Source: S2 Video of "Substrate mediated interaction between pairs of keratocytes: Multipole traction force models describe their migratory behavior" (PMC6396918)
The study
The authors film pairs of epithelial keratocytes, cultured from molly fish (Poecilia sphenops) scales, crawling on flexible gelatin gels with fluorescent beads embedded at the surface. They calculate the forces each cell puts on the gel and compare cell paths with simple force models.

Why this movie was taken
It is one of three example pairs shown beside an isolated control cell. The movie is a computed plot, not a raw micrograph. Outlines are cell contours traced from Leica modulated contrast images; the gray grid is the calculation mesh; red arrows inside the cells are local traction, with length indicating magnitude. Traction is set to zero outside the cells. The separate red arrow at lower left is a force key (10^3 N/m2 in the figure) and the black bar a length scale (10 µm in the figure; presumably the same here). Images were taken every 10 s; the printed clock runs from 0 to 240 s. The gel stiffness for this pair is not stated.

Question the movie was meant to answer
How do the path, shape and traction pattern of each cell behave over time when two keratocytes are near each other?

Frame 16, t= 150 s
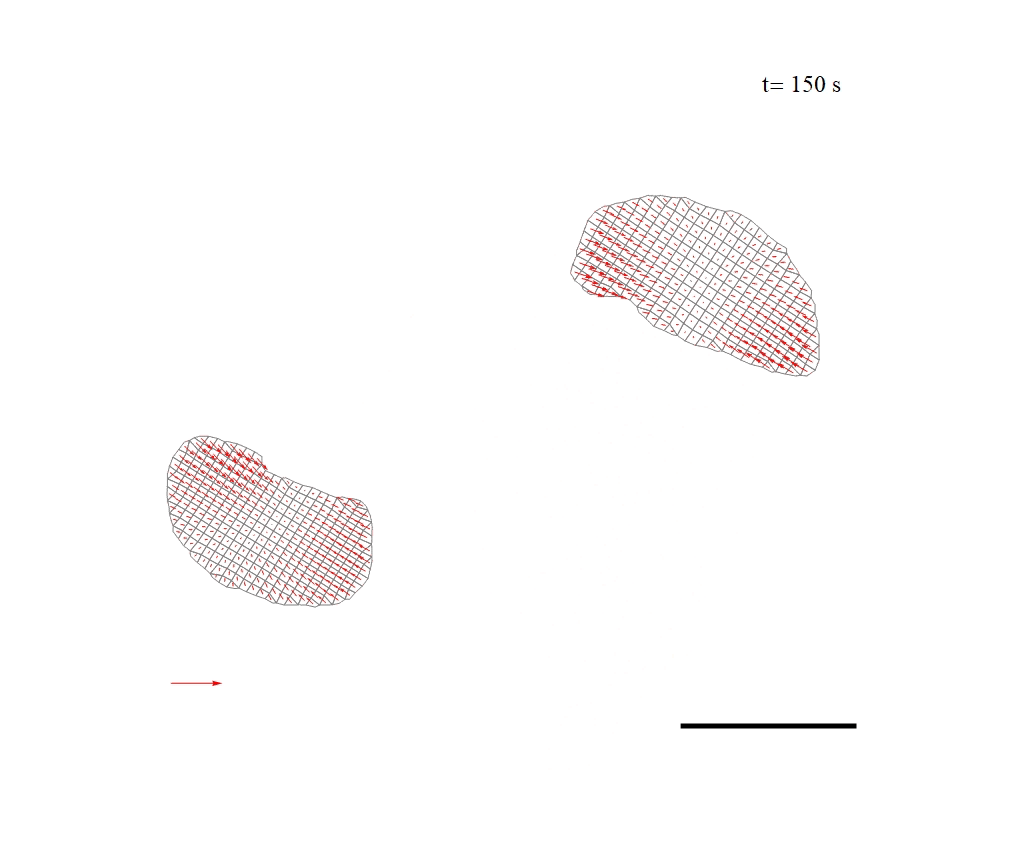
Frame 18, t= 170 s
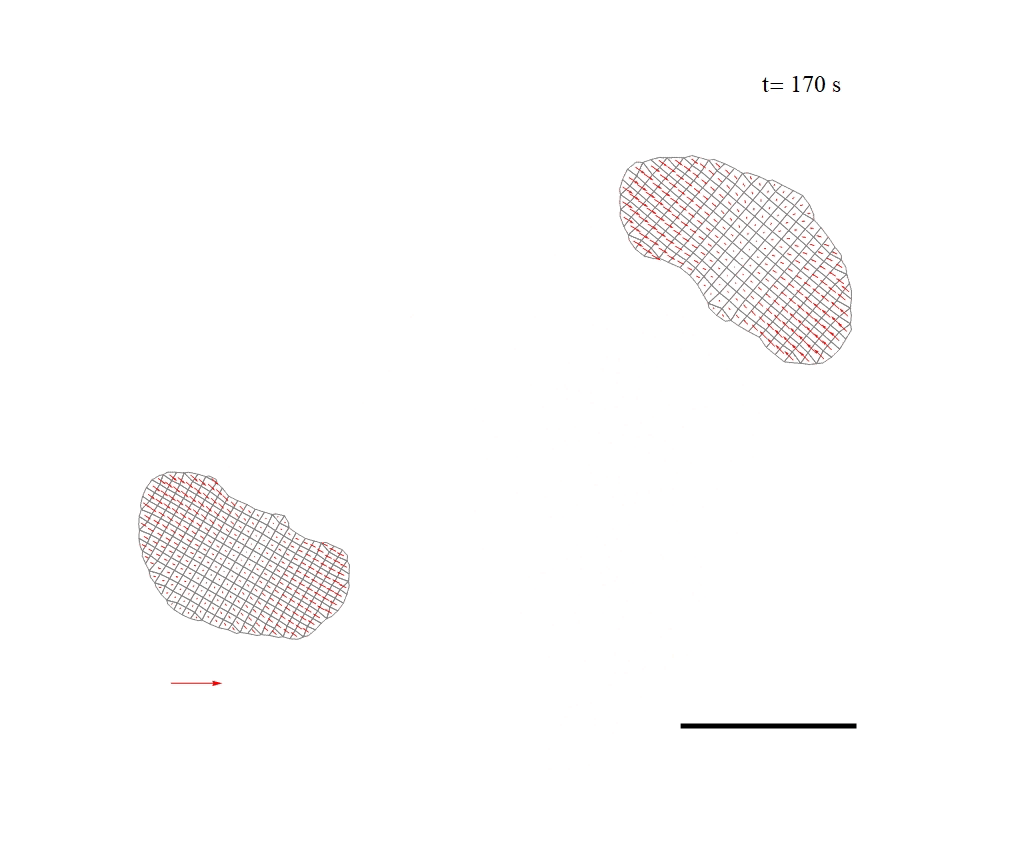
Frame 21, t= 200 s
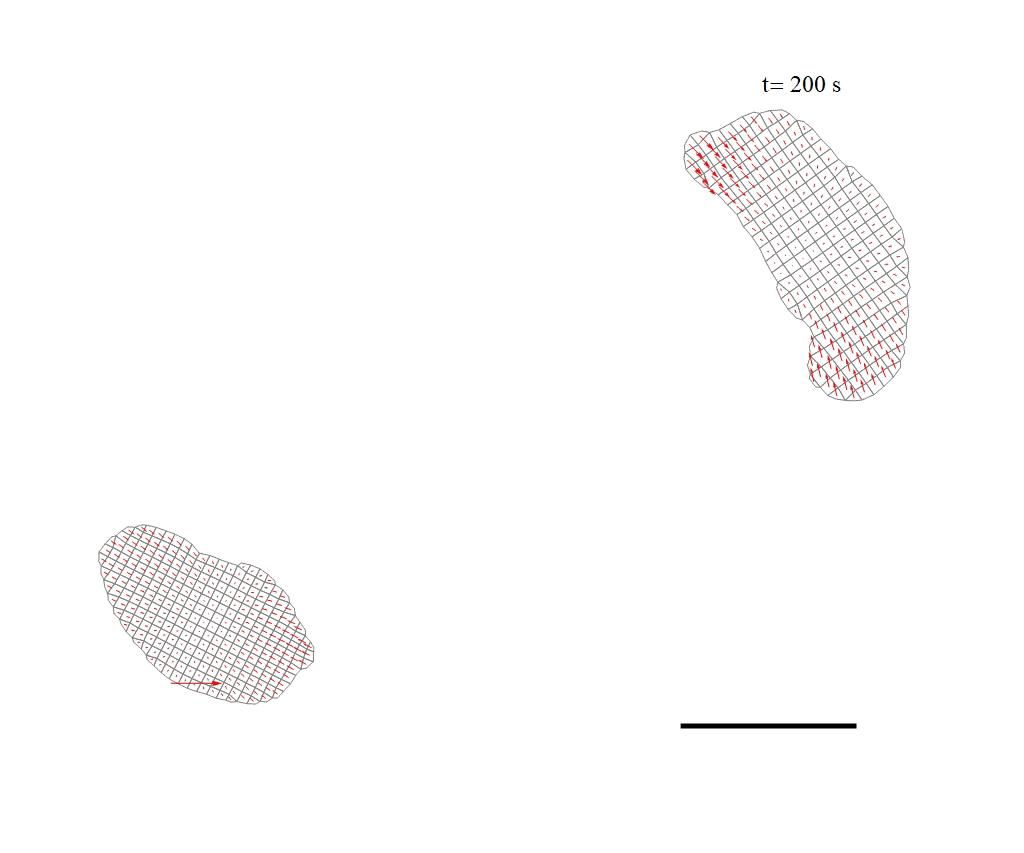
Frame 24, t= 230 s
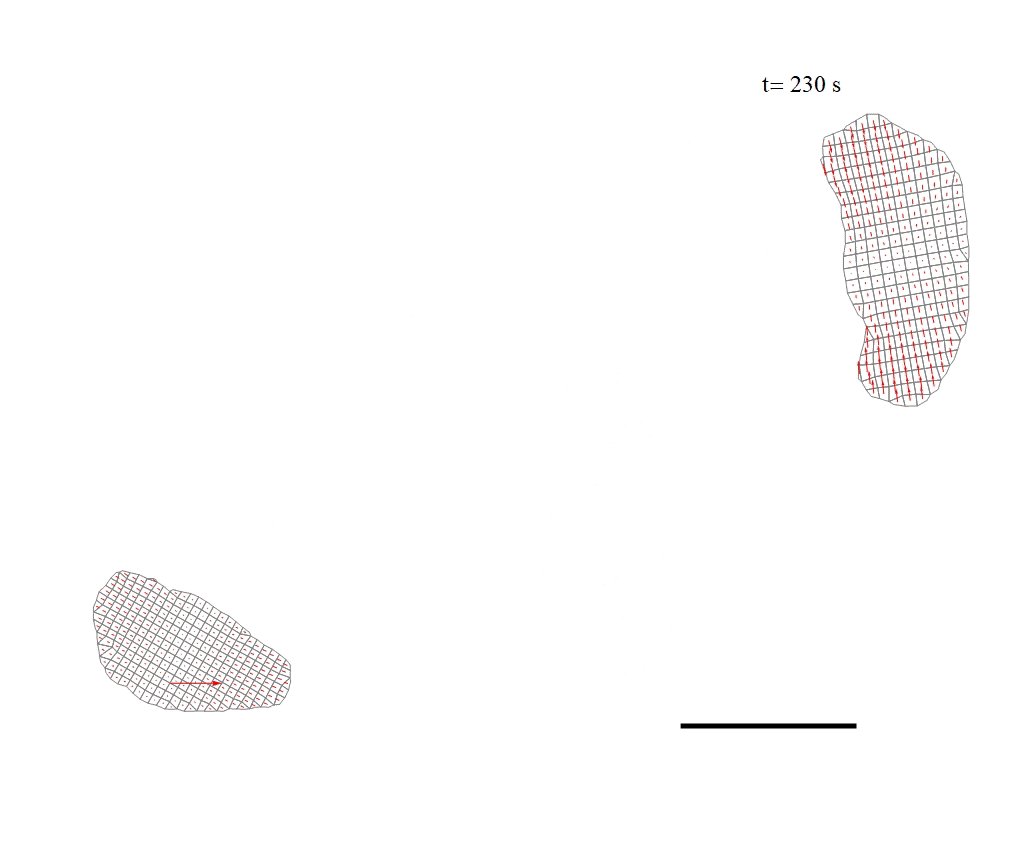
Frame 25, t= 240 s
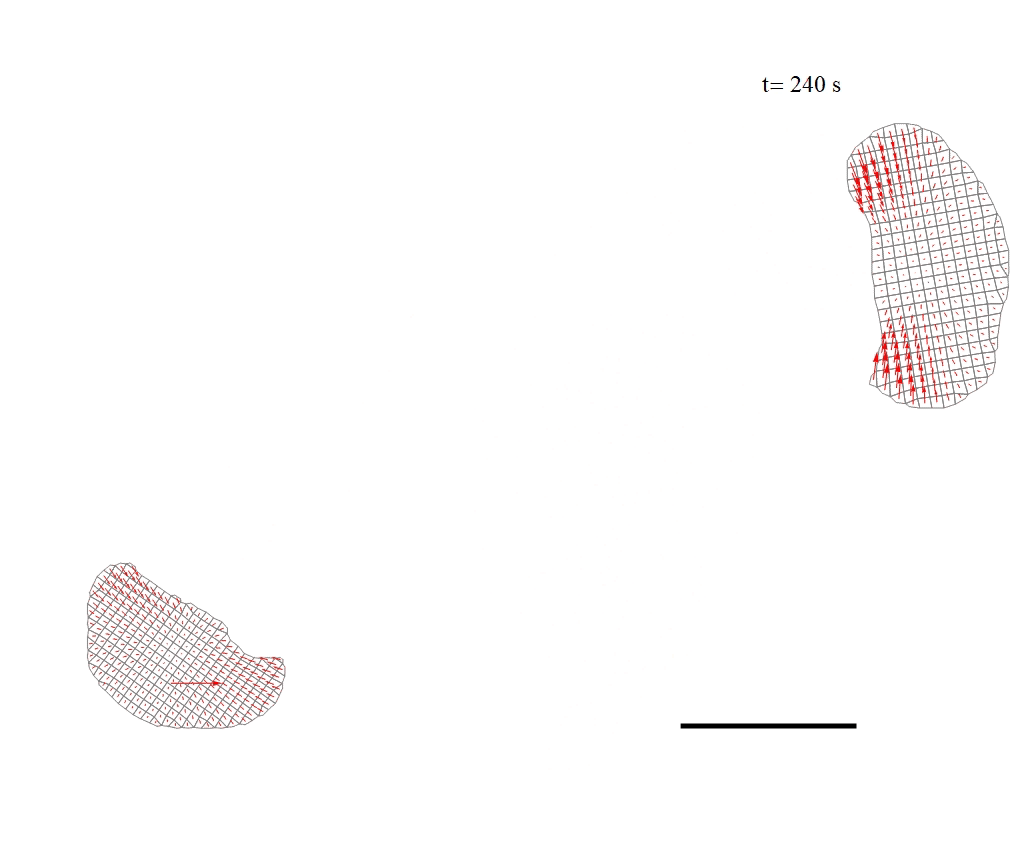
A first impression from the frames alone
Both fronts seem to speed up and stall in the same 10 s steps as the shared traction swings. Seen: rough bounding-edge readings from the contact sheets (error about 0.2 µm) give larger front steps in both cells for 150-160, 170-180, 190-200 and 230-240 s. Both give smaller steps for 160-170, 180-190 and 220-230 s. At 220-230 s the small cell's front does not advance, and the larger cell's moves about 0.6 µm. In the next step they move about 1 and 2.3 µm. Drawn traction mostly rises in the fast steps and falls in the slow ones. Exceptions: 140-150 s (slow steps, rising traction) and 200-220 s (cells differ); no such pattern is clear before about 140 s. Inference: the notes blame shared traction swings on reconstruction, but outlines come from a different image. Linked outline motion would need a cause upstream of both, such as uneven frame intervals, focus change or a real common drive. The cells move nearly oppositely, then at a wide angle, so a rigid stage shift should not speed both.

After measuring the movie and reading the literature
Two parting cells' front tips step together
As two fish skin cells crawl apart, their outermost front points lengthen and shorten their 10-second steps together in 8 of 9 changes, but this is seen in one of three pairs, is weak for the cell bodies, and its cause (chance, timing, outline tracing or biology) could not be tested.

What would settle the cause is missing: no contrast images, timestamps or bead images are available, so tracing, focus and timing remain untested. What follows is about one pair of cells.

Two keratocytes crawl apart. The first reader thought that after about 140 s their fronts lunged and stalled in the same 10 s steps. For the outermost front points this is right. In both cells the named fast steps exceed the named slow ones, and step size changes in the same direction in 8 of 9 late changes, against 5 of 13 earlier. The late correlation is 0.61 over ten steps (p=0.06); with slow speed trends removed it is 0.90, and a permutation test allowing for choice of window gives p=0.001. The raw version of that test is weaker, 0.03 to 0.07 for eight to ten steps and worse for longer windows.

It is much weaker elsewhere on the cells. Late raw correlations are 0.29 for the median front, 0.50 for the rear and 0.03 for the centroid; detrended they are 0.48, 0.67 and 0.36, and none passes the window scan. Centroid changes agree in 5 of 9. Nor does it repeat: 0 of 2 other pairs, front-extreme correlation 0.16 and -0.08, although S3's median front leans positive. Traction swings are shared in 3 of 3 pairs, so shared traction can occur without shared stepping.

No cause is established. Chance is the largest single share, about 45%: front steps tend to alternate in this paper's cells, the stretch was chosen after looking, and unrelated movies give an equally good raw match in 12-18% of stretches. But only 1.2% reach the detrended value. Uneven frame times would move both cells together and fit the matching rears, yet fronts vary by larger fractions than rears, so timing alone is not enough. A shared tracing or focus shift fits the area gains but should push rears back, and they move forward. A stage shift is unlikely at these headings. A real common drive is possible: late front steps follow drawn traction in both cells (0.70, 0.69), but the sign is reversed earlier.

The paper plots this pair's path and total traction, in an appendix box that seems mislabelled, but not front steps. Nothing like it was found in print. The next step is blind retracing with camera timestamps; until then it is a lead from one pair.

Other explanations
TRACING OR FOCUS SHIFT COMMON TO BOTH OUTLINES (about 20%). For: outlines were drawn by hand; late front steps go with area gain in each cell (0.58, 0.39) and area change leans positive between cells (0.39 detrended). Against: area link is negative early (-0.41), about zero in S1; rears move forward with fronts (0.41, 0.50), whereas swelling would push them back.
UNEVEN FRAME TIMES LATE IN THE MOVIE (about 18%). For: detrended rears match between cells (0.67), and one cell's front matches the other's rear (0.49, 0.41). A 20% jitter would give a late detrended centroid r at or below the observed 0.36 in 59% of trials, 40% jitter in 25%. Against: it should scale all parts alike, but front steps vary by 0.52 and 0.32 of their mean, rears by 0.22 and 0.19, so timing alone is insufficient; raw centroids are unlinked (0.03); over all 24 steps 30% jitter is unlikely (0.5%). The clock is even here; S3 labels its skip from 170 to 190 s.
REAL COMMON DRIVE OR COUPLING THROUGH THE GEL (about 12%). For: front and drawn traction rise together in both cells late (0.70, 0.69); the 37 µm gap lies within the authors' average out-of-range separations of about 65 or 50 µm. Against: sign reversed earlier, when the cells are closer; 0 of 2 other pairs.
STAGE SHIFT (about 2%). Headings 172 to 118 degrees apart; image-axis centroid steps 0.30 and -0.05 late.
OTHER (about 3%).
SHARED TRACTION SWINGS (3 of 3 pairs): a frame-wide reconstruction effect is plausible but untested.

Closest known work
PMC6396918 (source, opened): nearest. Same pair and tractions; reports turning and lagging force orientation, not linked stepping.
PMC3086868 (opened, passages): variable protrusion and retraction in single keratocytes, more at low adhesion; nothing about pairs.
PMC6345967 (opened, passages): best traction smoothing varies among images of a time sequence; relevant to shared traction swings, not to outlines.
PMC8942371, PMC8666840 (search abstracts only): edge motion or cell motion related to traction within single cells of other types.
Left as new: step-to-step agreement of two separated cells' front tips, in one pair, cause untested. Seven searches found no such report.

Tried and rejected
My first version called this accidental from raw correlations. Detrending, which it had reported only for centroids, gave a late front-extreme r of 0.90 and scan p of 0.001, so that verdict was withdrawn. Also tried: median front, rear, centroid, area and box edges; five front percentiles by three widths; circular and reversed nulls, pooling of three pairs, median split; injected interval jitter; unrelated-movie nulls; jackknife and lags (raw whole-movie 0.30 at zero lag, negative at all others tried). S3 after contact dropped because outlines merge. S5-S11 (model simulations) not opened.

